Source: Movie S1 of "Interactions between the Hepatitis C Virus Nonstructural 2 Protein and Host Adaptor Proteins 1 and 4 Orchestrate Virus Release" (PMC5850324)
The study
The authors work in cultured human hepatoma cells (Huh7.5) and ask whether host adaptor protein complexes, which sort cargo into transport vesicles, have a part in the late steps of the HCV life cycle. They use binding assays, gene depletion, viral mutants, kinase inhibitors and live imaging.

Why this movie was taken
It is one of the live-cell examples pairing HCV with the adaptor AP-4. Cells were infected with HCV carrying a tetracysteine tag in its core protein (TC-core), transfected with AP-4-mCherry, and labelled with the biarsenical dye FlAsH 72 h after infection. Green is TC-core; red is AP-4; yellow or orange is where the two signals overlap. The virus is not described as mutant and no drug treatment is mentioned for this movie. It is a single, very small crop (37 by 39 pixels, 74 frames) around a punctum. Frame interval and pixel size are not given in the available text, and no clock or scale bar is visible in the frames shown.

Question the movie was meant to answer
How do the core and AP-4 signals behave over time, in position and relative to each other?

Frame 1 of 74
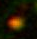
This is a tiny patch of cytoplasm in a hepatoma cell that has been making HCV for three days. Core is the capsid protein. In other work it gathers on lipid droplets and is packaged at nearby ER membranes, and the enveloped particles then leave through the secretory pathway. AP-4 is a four-subunit adaptor, found mainly at the trans-Golgi network, where it is thought to select cargo for vesicles without using clathrin [PMC6160451]. FlAsH bound to TC-core marks the viral protein, whether in a particle or not, while AP-4-mCherry marks the adaptor. The experiment asks whether the two stay together as a carrier moves, or only meet by chance.

At the start, core and AP-4 already share one compact punctum, with a much fainter AP-4 patch almost two punctum widths away. They overlap through its middle, but AP-4 dominates one side and core extends beyond it on the other. This could be core cargo on part of an AP-4-coated membrane, or two neighbouring structures too close to resolve; movement between exposures of the two channels could also produce the offset. The AP-4 makes a post-Golgi carrier or a piece of trans-Golgi membrane plausible, but core also sits on lipid droplets and no organelle is marked here. One frame cannot show transport or binding. Lasting joint movement would be stronger evidence of a shared carrier.

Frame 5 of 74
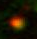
Core and AP-4 stay together and creep slowly in one direction, toward the core-leading side, by roughly a tenth of the punctum's width between frames 1 and 5. The faint AP-4 patch nearby shifts the same way, so the simplest reading is that this bit of cytoplasm, the whole cell or the stage is drifting, rather than that a motor is pulling this one structure along a track. In other cells, secretory carriers alternate between pauses and microtubule runs, so it could be a carrier between runs. It could equally be a patch of trans-Golgi membrane that has not detached, and without a frame interval the speed is unknown.

AP-4 keeps dominating the same side while core extends beyond it on the other. The creep per frame is much smaller than this offset, so movement between exposures now explains it less well. Core and AP-4 may occupy different parts of one membrane or two touching structures, though a fixed misalignment of the channels would look similar. The balance between the two signals varies only slightly, giving no good evidence that either protein is being gained or lost.

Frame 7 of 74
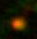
Core and AP-4 remain together and keep creeping in the same direction, and by frame 7 the pair has moved about a quarter of its own width since the start. The faint AP-4 neighbour has moved about as far, so the structure is still not travelling relative to its surroundings, as expected for a membrane that is tethered or confined while the local cytoplasm or the field drifts.

The AP-4-rich side is strongest in frame 6. By frame 7 the punctum looks rounder, and the two signals overlap more evenly, although AP-4 still leads on its usual side and core on the other. This could mean that an elongated membrane has turned slightly, or that two touching structures have moved closer. A change this small in a single frame is also within the flicker seen so far, so it does not show AP-4 leaving or core being loaded. The variation does suggest that a fixed channel misalignment may not explain the whole offset, but noise and compression could account for it too.

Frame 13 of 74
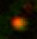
Core and AP-4 are still together, so their association has now lasted through 13 frames. The pair has crept about a third of its own width since frame 1, always toward the same side, and the faint AP-4 neighbour has kept a nearly constant distance from it. That fits a tethered carrier or a fixed membrane carried along by drift, not a motor-driven run. This persistence makes a brief chance crossing of two freely moving structures less likely, but two neighbours that are both held in place remain possible.

Core is now about a fifth dimmer than in the first frames while AP-4 is not. Core leaving would look like this, but biarsenical dyes on core bleach quickly in other live imaging [PMC3252379], so fading of FlAsH is the simpler reading.

AP-4 stays strongest on its usual side. The two signals overlap more evenly around frames 10 to 12, then core stands out again at the opposite edge in frame 13. The more even overlap was therefore not a lasting rearrangement, and the straight borders in frame 13 look like compression blocks.

The neighbouring AP-4 patch is dim but persists, so it is probably a real second AP-4 membrane.

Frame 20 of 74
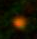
Core and AP-4 remain on the same structure through frame 19, with AP-4 strongest on its usual side and core extending past it on the other. The pair creeps only slightly further. Nothing here suggests a motor has begun to pull it along a track, and neither protein has separated from the other.

In frame 20 the punctum is dimmer and rounder, and the AP-4 centre sits closer to the core centre, so the two overlap more evenly. Both signals weaken together, by about a tenth, so selective shedding of the AP-4 coat or release of core is a poor explanation. The faint neighbouring AP-4 patch has also been dimmer since about frame 17, which points to a shared cause such as a small focus change. However, the blocky pattern of the earlier frames vanishes in frame 20, so a change in compression could account for much of that frame's look. Later frames must show whether it lasts.

The neighbour stays in the same place relative to the punctum and does not visibly join it.

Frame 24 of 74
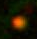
Core and AP-4 are still held together on the same structure, and the dimming in frame 20 did not last. Both signals recover together over the next frames and are strong again by frame 24, so the dip was not the start of uncoating or of core leaving. Bleaching would not reverse like this either. The faint AP-4 neighbour brightens again over the same frames, which favours a cause shared by both membranes, such as a focus or illumination change, over a tilt of this one membrane. Compression also contributes, producing the fine stripes now crossing the punctum.

AP-4 and core overlap unusually evenly from frame 20 to frame 23, most of all in frame 23, then AP-4 again leads on its usual side with core fringing the other in frame 24. A fixed channel misalignment alone would not narrow and reopen like this, although compression could shift the apparent centres. The arrangement keeps returning, so there is no sign of lasting remodelling.

The neighbouring patch has no clear core signal, though low levels would be missed, and it stays separate from the punctum.

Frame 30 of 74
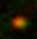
Core and AP-4 remain together on a structure that is still held in place. Through frame 28 its arrangement barely changes, with AP-4 leading on its usual side and core fringing the other, so the pairing has now lasted 30 frames without a transport run.

AP-4 dims slightly in frame 29 and by about a sixth in frame 30, while core in frame 30 is as bright as it was in frame 28. Loss of some AP-4 coat while core stays would look like this. However, the faint AP-4 neighbour also weakens from frame 28 onward. Two separate membranes losing AP-4 together point to a common cause, such as weaker AP-4 excitation or a focus change that affects AP-4 more than core, though a shared drop in AP-4 recruitment cannot be excluded. Only a fall confined to the core-positive punctum, and one that persists, would support uncoating there.

The neighbour does not visibly join the punctum.

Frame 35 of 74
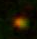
AP-4 weakens substantially on the held structure while core stays, without the two separating. After a brief rise in frame 32, AP-4 falls by frames 34 and 35 to about 70% of its level around frames 25 to 29, whereas core is nearly unchanged, so the core-rich side now looks as prominent as the AP-4-rich side. The decline lasts longer than any earlier dip.

A loss of coat from a membrane that keeps its core would look like this, as would mCherry bleaching faster than FlAsH. The faint AP-4 neighbour has dropped to about half over the same frames, however, so the cause is probably common to both membranes: dimmer excitation, focus, bleaching, or less likely a regional fall in AP-4 recruitment. Uncoating of the core-positive structure alone is a poor fit.

The two halves meet at a straight border that stays in nearly the same place, which is probably a compression block edge. An offset exists between the two centres, but its sharpness says little about separate membrane domains.

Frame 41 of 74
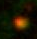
AP-4 recovers instead of continuing to fall, and core and AP-4 remain together on the same held structure. AP-4 reaches a low in frame 37, then climbs frame by frame to a level about 40% higher in frame 41, while core changes little. This argues against irreversible coat loss or mCherry bleaching as the cause of the dip. The smooth climb over four frames is also unlike one-frame compression flicker.

New AP-4 could have bound, since adaptors in other systems exchange between membrane and cytosol. But the faint AP-4 neighbour falls to its lowest in frame 37 and is clearer again by frames 40 and 41, so both membranes fade and return together. A change in focus or AP-4 excitation explains that most simply; recruitment at the core-positive structure is not shown.

By now the pair has drifted about half its own width since frame 1, with the neighbour keeping its distance. Core continues to extend past AP-4 along the same diagonal as in earlier frames. The offset may be partly real, though channel misalignment remains possible. The neighbour remains separate.

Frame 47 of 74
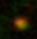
Core and AP-4 stay together on the same held structure, and AP-4 is strong from frame 42 to 45, nearly back to its early level. It then begins to fall in frame 46 and is down by about 30% in frame 47. No transport run begins, and the slow drift has nearly stopped.

In frame 47 the remaining AP-4 looks spread along the upper side while core stands out at the lower far corner. A membrane losing AP-4 while keeping core would look like this, as would core cargo shifting away from an AP-4 domain. But the two centres are hardly farther apart than usual; what changes is that AP-4 drops while core brightens in this one frame. The core patch also has straight inner borders that appear just as the stripes vanish, so compression exaggerates the split. Only lasting separation would support uncoating or release.

The diagonal direction is the one seen since the start. The faint neighbouring AP-4 patch is weaker in frames 46 and 47 than in the bright frames before, stays in place and does not visibly join.

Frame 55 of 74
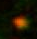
AP-4 and core are still together on the same held structure. The split look of frame 47 is gone in frame 48, so core was not leaving and compression is its likeliest cause. AP-4 itself does not return at once: it stays low for several frames, then climbs gradually from frame 50 and is strong again by frames 54 and 55, while core barely changes.

This second slow loss and return could mean AP-4 exchanging with the cytosol while core stays, or a change in focus or AP-4 excitation. The faint neighbouring AP-4 patch is also dim through this stretch, as in the earlier dip, which favours the imaging explanation. The near-complete return argues against much mCherry bleaching so far.

Core still fringes the lower far side, most clearly in frame 54, so the diagonal offset persists. That could mean core occupies part of an AP-4 membrane or a touching neighbour, with channel misalignment still possible.

On the other side of the punctum from the first neighbour, a second faint AP-4 patch starts to show at the edge of the field by frames 53 to 55, without obvious core. No merger is seen.

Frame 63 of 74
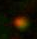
AP-4 on the held structure fades again while core stays nearly constant. AP-4 is strong through frame 58, then loses about a quarter by frames 61 to 63, whereas core drops by less than a tenth, and the pair does not move off.

Selective release of AP-4 from a membrane that keeps core would look like this. Yet the first AP-4 neighbour shows up in frames 56 to 59 and then fades, and the second patch, at the edge of the field, brightens to a peak in frames 58 and 59 and then loses about half. Separate AP-4 structures thus fade at about the same time, so a change in focus or AP-4 excitation is the likelier cause, although the edge patch may also be moving in and out of view. Simple bleaching fits poorly because AP-4 had just brightened. Uncoating is not shown.

Core still fringes the lower far side, so the diagonal offset persists through the dimming. Neither neighbouring AP-4 patch shows obvious core, and no fusion or budding with the punctum is seen.

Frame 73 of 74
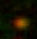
Core and AP-4 are still on the same held structure as the movie nears its end, so they have stayed together for 73 frames without a transport run or lasting separation. AP-4 falls by about a third from frame 64 to its low at frames 68 to 70, to roughly half its level early in the movie, while core falls by only about a sixth, so core is most prominent on its usual far side. AP-4 then rises in frames 71 and 72 and is partly down again in frame 73, still leading on its usual side. The decline was therefore not completed uncoating. Adaptor exchange with the cytosol could make AP-4 fall and return, but so could a focus or excitation change.

The nearby faint AP-4 patch has also sunk almost to background, which fits a shared cause, but the patch at the edge of the field does not fade further, so local AP-4 loss cannot be ruled out here. The recovery means bleaching cannot explain the whole decline, though slow fading of both dyes may add to it.

This persistence supports a shared membrane or two tethered neighbours over a chance crossing. It shows neither binding nor joint transport, and core signal alone cannot tell whether a virion is present.

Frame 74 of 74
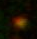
Core and AP-4 end the movie still together, so their pairing outlasts the recording with no visible parting. In frame 74 the punctum is slightly dimmer, AP-4 is strongest toward its upper near corner, and core stands out more along the lower far side. The distance between the two centres is about the movie's average, so this is the usual diagonal offset and does not show AP-4 or core leaving.

The structure has moved in total by about half its own width, mostly in the first 40 frames, and the faint AP-4 neighbour kept nearly the same distance for as long as it could be followed. The pair therefore did not travel relative to its surroundings; transport of this whole region together would not be seen in so small a field.

The movie supports a lasting association on a membrane that stays put, possibly a trans-Golgi element or a paused carrier. Core on large lipid droplets is also immobile in other work [PMC3197604], so that site is not excluded. It cannot show direct binding, AP-4-driven transport or virion release.

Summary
In HCV-infected hepatoma cells, core forms the capsid, and the finished particles are known to leave through the secretory pathway. AP-4 is thought to select cargo at the trans-Golgi network. Here core and AP-4 shared one small structure from frame 1 to frame 74, with no lasting separation and no transport run. Both signals crept together in one direction, about a third of the punctum's width by frame 13 and half by about frame 40, then nearly stopped. A faint AP-4 neighbour drifted with them, so this was probably drift of the cytoplasm, cell or stage. AP-4 led on one side while core extended beyond it on the other.

AP-4 rose and fell several times. It was low around frames 34–38, 47–53 and 66–70, and high around frames 42–45 and 55–58, while core changed far less and mainly faded slowly, by about a third in all. The faint neighbour dimmed and brightened along with the punctum's AP-4, so focus or excitation is a likelier cause than uncoating. The one-frame split in frame 47 was probably compression. A second faint AP-4 patch appeared at the edge of the field from about frame 53. No budding, fusion, completed uncoating or virion release was seen. The structure may be a trans-Golgi membrane, a paused carrier or a lipid-droplet site, but none was tested. The frame interval is unknown, so durations cannot be given in seconds.

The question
The movie answers this partly. The two signals stay together throughout (compare frames 1, 13, 35, 55 and 74), offset but overlapping, and share the same slow drift. Their relative strengths fluctuate reversibly, mostly through AP-4. The distance to the AP-4 neighbour hardly changes for as long as it can be followed, so lasting association is clear but joint transport is not. A companion movie of the same pairing (Movie S2) does show core and AP-4 travelling several punctum widths together, so this one looks like a stationary example. In other work fewer than one in five core puncta moved more than 1 µm [PMC3252379]. Lasting overlap makes a chance crossing unlikely, yet two tethered neighbours remain possible. One punctum, blurred and compressed, cannot show binding, a need for AP-4, or whether core is inside a virion.

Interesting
First, core extends past AP-4 along the same diagonal from frame 1 to the end, by roughly a seventh of the punctum's width on average, apart from nearly even overlap around frames 20–23. Core may occupy part of an AP-4 membrane or a touching neighbour. Confidence is low, because channel misalignment could produce most of it, although the offset differs between the paper's movies. Multicolour beads and super-resolution or correlative electron microscopy would test this.

Second, AP-4 varies much more than core, as in frames 30–44 and 58–72. Exchange of AP-4 with the cytosol while core stays would look like this, but the neighbouring AP-4 patch fluctuates in step (correlation about 0.86 after smoothing and removing the trend), which points to imaging or, less likely, a regional change in AP-4 recruitment. Confidence that the cause is shared is moderate. Photobleaching AP-4-mCherry on core-positive puncta, with a stable membrane marker in the same spectral channel as a control, would test it.

Third, two faint nearby AP-4 patches lack obvious core, so AP-4 membranes may differ in cargo. Confidence is low, because both are near background and one is cut by the edge. Counting core-positive and core-negative AP-4 puncta across many cells, with trans-Golgi, lipid-droplet and envelope-protein markers, would show whether this is common and what each membrane carries.

